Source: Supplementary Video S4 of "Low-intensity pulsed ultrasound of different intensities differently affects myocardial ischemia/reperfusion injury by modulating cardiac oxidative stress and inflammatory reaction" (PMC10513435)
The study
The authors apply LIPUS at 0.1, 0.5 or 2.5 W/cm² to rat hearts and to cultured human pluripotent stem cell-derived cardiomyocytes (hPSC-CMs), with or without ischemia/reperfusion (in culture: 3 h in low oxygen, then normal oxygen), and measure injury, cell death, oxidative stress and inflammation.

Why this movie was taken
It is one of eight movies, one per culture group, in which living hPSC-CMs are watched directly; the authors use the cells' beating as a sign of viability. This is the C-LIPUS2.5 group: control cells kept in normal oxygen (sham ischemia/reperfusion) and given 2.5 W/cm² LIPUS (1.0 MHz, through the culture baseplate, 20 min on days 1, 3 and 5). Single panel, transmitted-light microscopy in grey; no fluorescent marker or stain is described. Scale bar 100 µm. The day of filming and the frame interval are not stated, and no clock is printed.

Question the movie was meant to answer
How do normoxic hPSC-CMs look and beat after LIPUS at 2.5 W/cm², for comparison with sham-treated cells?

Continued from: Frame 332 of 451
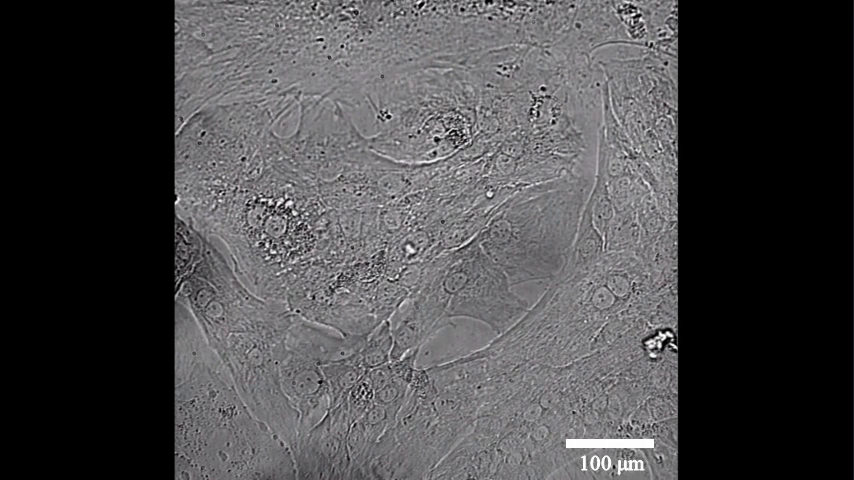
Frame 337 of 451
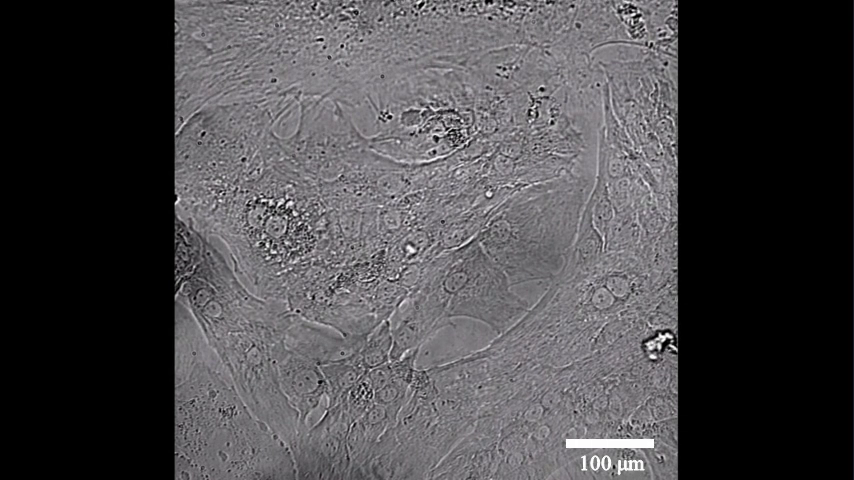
The granule-rich cell beside the curved border fires another beat. A faint patch, about a quarter of full strength, is present from frame 333 to 336, and at 337 the dense smooth patch, fold and packed granules return together. Released calcium is probably engaging many myofibrils, with the held frames hiding how smoothly. Small dark granule clusters on either side of the cell shift roughly 1-2 µm toward it, which suggests that it pulls its neighbours inward through their junctions. The process near the far gap narrows and brightens, so that region again shares the beat, by electrical coupling, mechanical pull or both.

At 333-336 the paired nuclei on the opposite flank are already about a third displaced, while the central nuclei have not begun to move in their own direction. The centre again follows the rest of the sheet.

This beat starts about 16-18 frames after the one around 318, so near-regular pacing continues. Excitation and shortening are still working late in the movie.

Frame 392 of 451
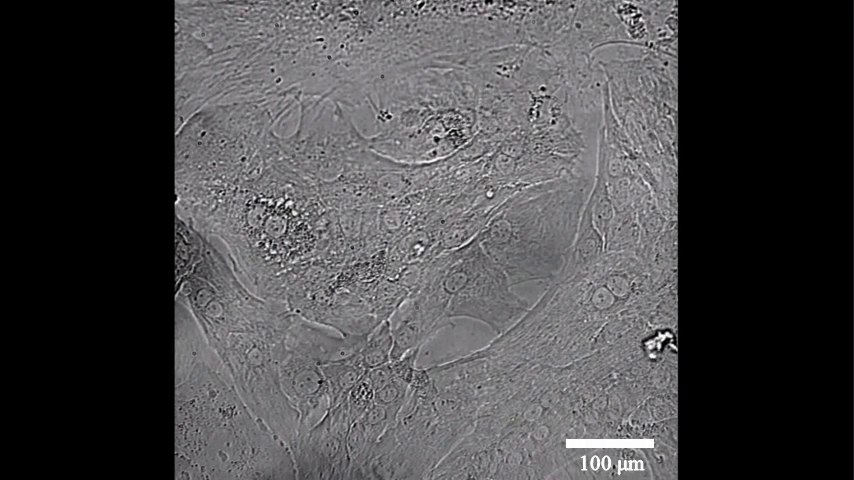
The granule-rich cell beside the curved border keeps its near-regular beat. It relaxes from 337 by about frame 343, contracts at 355-359, again at 375-377, and begins another beat at 391-392. Each strong contraction brings back the dense patch and fold, and each is followed by loosened granules, so the cell recovers excitability and clears calcium within every cycle. Onsets fall 16-22 frames apart, with no skipped beat.

The faint patch at 391-392 is a rising contraction. The paired nuclei and the clump on the opposite flank have begun the small inward and sideways shift that opens each beat, while the central nuclei and the other granular cell, which always follow, have not yet moved.

The central refractile body ends up about 10 µm away and splits into two bright lobes while nearby nuclei return to their places after each beat, consistent with a loosely attached object that tumbles. Neighbouring cells remain spread and joined.

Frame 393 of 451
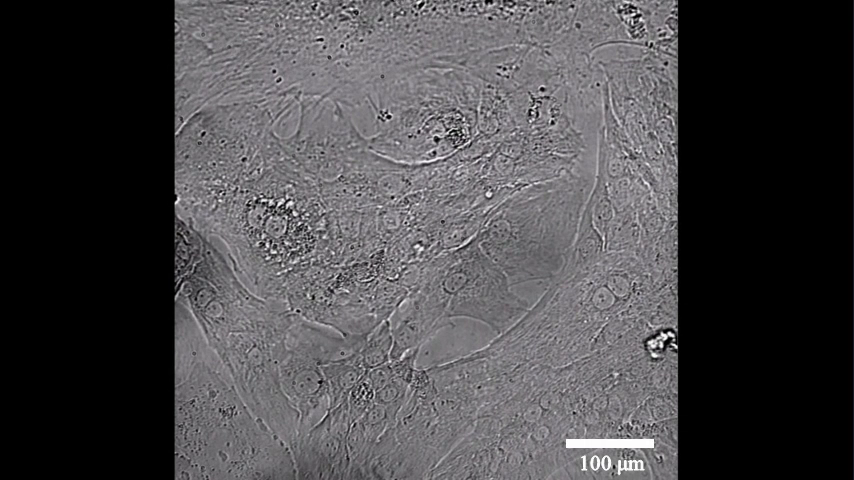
The sheet passes from the rise of a beat to its decay within one frame, so the crest was probably not recorded. The granule-rich cell beside the curved border loses the faint patch of frame 392 and its granules are almost back in their resting places, while the nuclei on the far side of the bare gaps have also returned.

Other cells are still shortened. Nuclei just beyond the granule-rich cell have moved more than 1 µm in the contraction direction since 392, central nuclei have shifted by about 0.8 µm, and the clump on the opposite flank has swung about 1.6 µm outward, as it does late in each beat. These regions therefore hold tension after the granule-rich cell has relaxed, probably because their calcium transient or cross-bridge cycle ends later.

A line and a nucleus beside the border become clearer; fine texture sharpens across the whole field at the same moment, so a compression refresh explains some of this. The beat begins about 16 frames after the one at 375. The cells remain spread and joined.

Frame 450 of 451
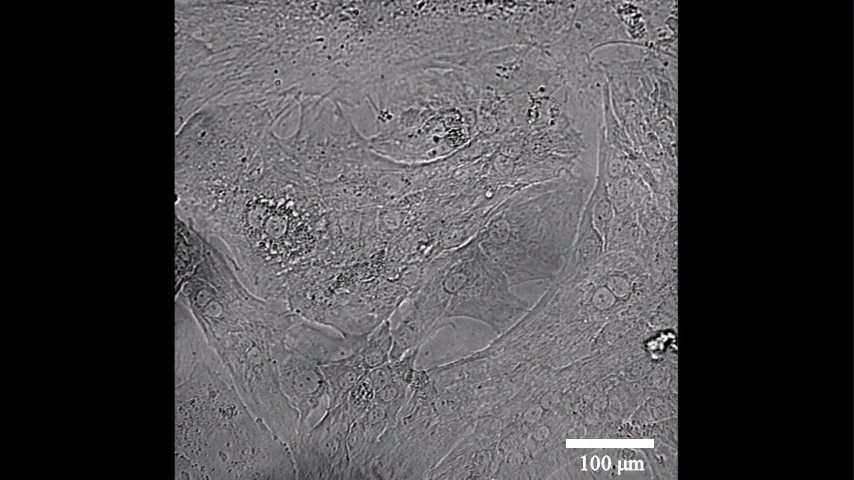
The granule-rich cell beside the curved border is beating steadily as the movie closes. It is loose at frame 403, bunched with the dense smooth patch from 408 to 413, loose at 421, bunched again at 429-432, loose at 441, and contracts once more at 448-449. The weaker patch at 450 is this last contraction decaying. Onsets 17-21 frames apart, each followed by relaxation, suggest regular excitation with calcium released and cleared every cycle.

With the earlier beats, this makes near-regular pacing, about 18-19 frames per beat with modest variation, the best reading for the whole movie. No beat has been skipped.

The sheet continues to move as a unit, with the central cells letting go after the granule-rich cell. The refractile body creeps another 8 µm or so, while neighbouring cells stay spread and joined. These normoxic cells therefore keep contracting after 2.5 W/cm² without visible detachment; whether rate or strength changed needs the sham culture and a frame interval.

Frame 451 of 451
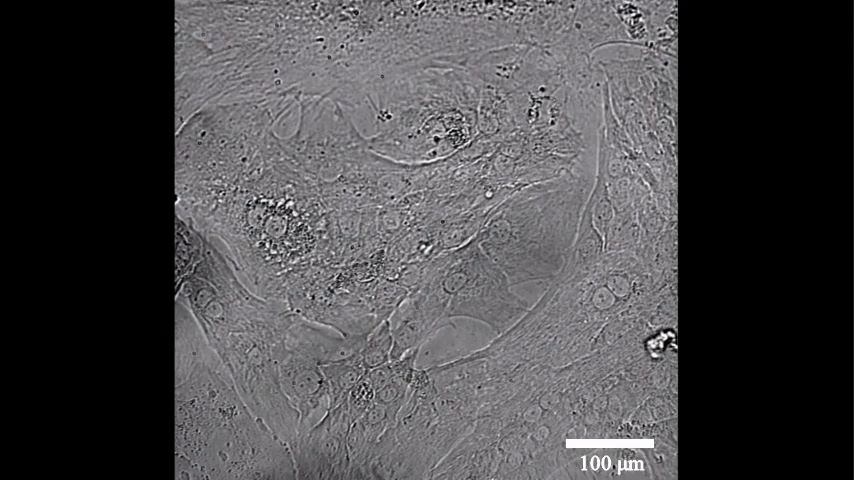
The granule-rich cell beside the curved border finishes its last beat in this frame. The weak patch of frame 450 fades to a trace, the dark granule cluster beside the cell and the nuclei across the bare gaps return by about half a micrometre toward rest, and the clump on the opposite flank moves about 1 µm back. Calcium is probably leaving the myofilaments as elastic recoil takes over.

The centre of the sheet is still contracted. Its nuclei and the other granular cell remain displaced by roughly 0.6-1 µm, so the movie stops while these cells have yet to let go, the same order as in earlier beats. A line and nucleus beside the border look clearer, but they belong to cells still near their contracted position.

The movie therefore ends with attached, spread normoxic cells that contracted and relaxed repeatedly and near-regularly after 2.5 W/cm². It shows preserved function, not benefit or harm, without the sham culture.

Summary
These human stem cell-derived cardiomyocytes form a spread, joined sheet that beats without visible stimulation. In such cells generally, an action potential admits and releases calcium, myosin shortens the sarcomeres, and calcium removal lets the cell lengthen. The clearest beater is the granule-rich cell beside the curved border, whose granules bunch while a dense smooth patch and fold appear. The movie opens as one beat decays, and 24 more begin, at frames 18, 40, 58, 76, 93, 112, 132, 150, 166, 183, 205, 223, 241, 258, 280, 301, about 317, 333, 355, 375, 391, 408, 429 and 447. The mean interval is 18.6 frames (range about 15-22, partly from held frames), so pacing is near-regular with no skipped beat. Beats that look weak (76, 318, 391) had their crests missed between recorded frames. Most of the sheet moves in each beat by about 0.5-2 µm and returns; the strip beyond the granule-rich cell and the sparse corner stay still. The cells stay attached throughout.

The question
Largely answered for this field. Normoxic cardiomyocytes treated at 2.5 W/cm² look spread, attached and joined, with smooth-edged nuclei and no widespread rounding (frames 1, 150, 332 and 451). They contract and relax in every cycle, as contracted frames 183, 241, 280 and 375 show against relaxed frames 182, 255, 279 and 332. In the sham movie of the same length and format, also spread and beating regularly, 13 beats occur (about 34 frames each). The 0.1 and 0.5 W/cm² movies show 12 and 14. This field thus beats nearly twice as often per frame as sham, and each contraction is shorter by a similar factor. That could be faster pacing, or simply a different frame interval, since none is stated. Typical displacement at peak is smaller here (median about 0.5 µm against 1.1 µm in sham), but this field has more bare and still areas. With one field per group and no filming day, neither difference can be assigned to ultrasound, and beating does not exclude subtler injury.

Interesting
First, the sheet beats in two steps. The granule-rich cell, the large nucleus below it and the paired nuclei on both flanks, up to about 300 µm apart, rise and fall together. The central cells and the other granular cell follow by about 1-3 frames and are still displaced when the first group has relaxed (frames 78, 168, 243, 303 and 393). Electrical spread between cardiomyocytes is very fast, under 0.1 ms for a 60 µm pair and about 11 ms even across two fibroblasts (PMC3123623), and in other hPSC-CM sheets the order of contraction need not follow that of excitation (PMC7511828). A slower calcium transient or twitch in the central cells is therefore likelier than slow conduction (lag fairly certain, cause not). Fast calcium imaging with motion tracking in the same field, with and without a gap junction blocker, would test it.

Second, movement is uneven: the granule-rich cell bunches strongly while some cells shift by 0.5 µm and others not at all. The quiet cells could be non-myocytes, immature myocytes or firmly anchored ones. Calcium imaging followed by troponin and α-actinin staining would separate these.

Third, the central refractile body travels about 65 µm by frame 451, fairly steadily through beats and rests, changing shape as if tumbling. A loose dead cell or debris carried by fluid is likeliest (moderate confidence), but a motile cell is possible if frames are widely spaced. Timed imaging with a viability dye and tracer beads would distinguish these.

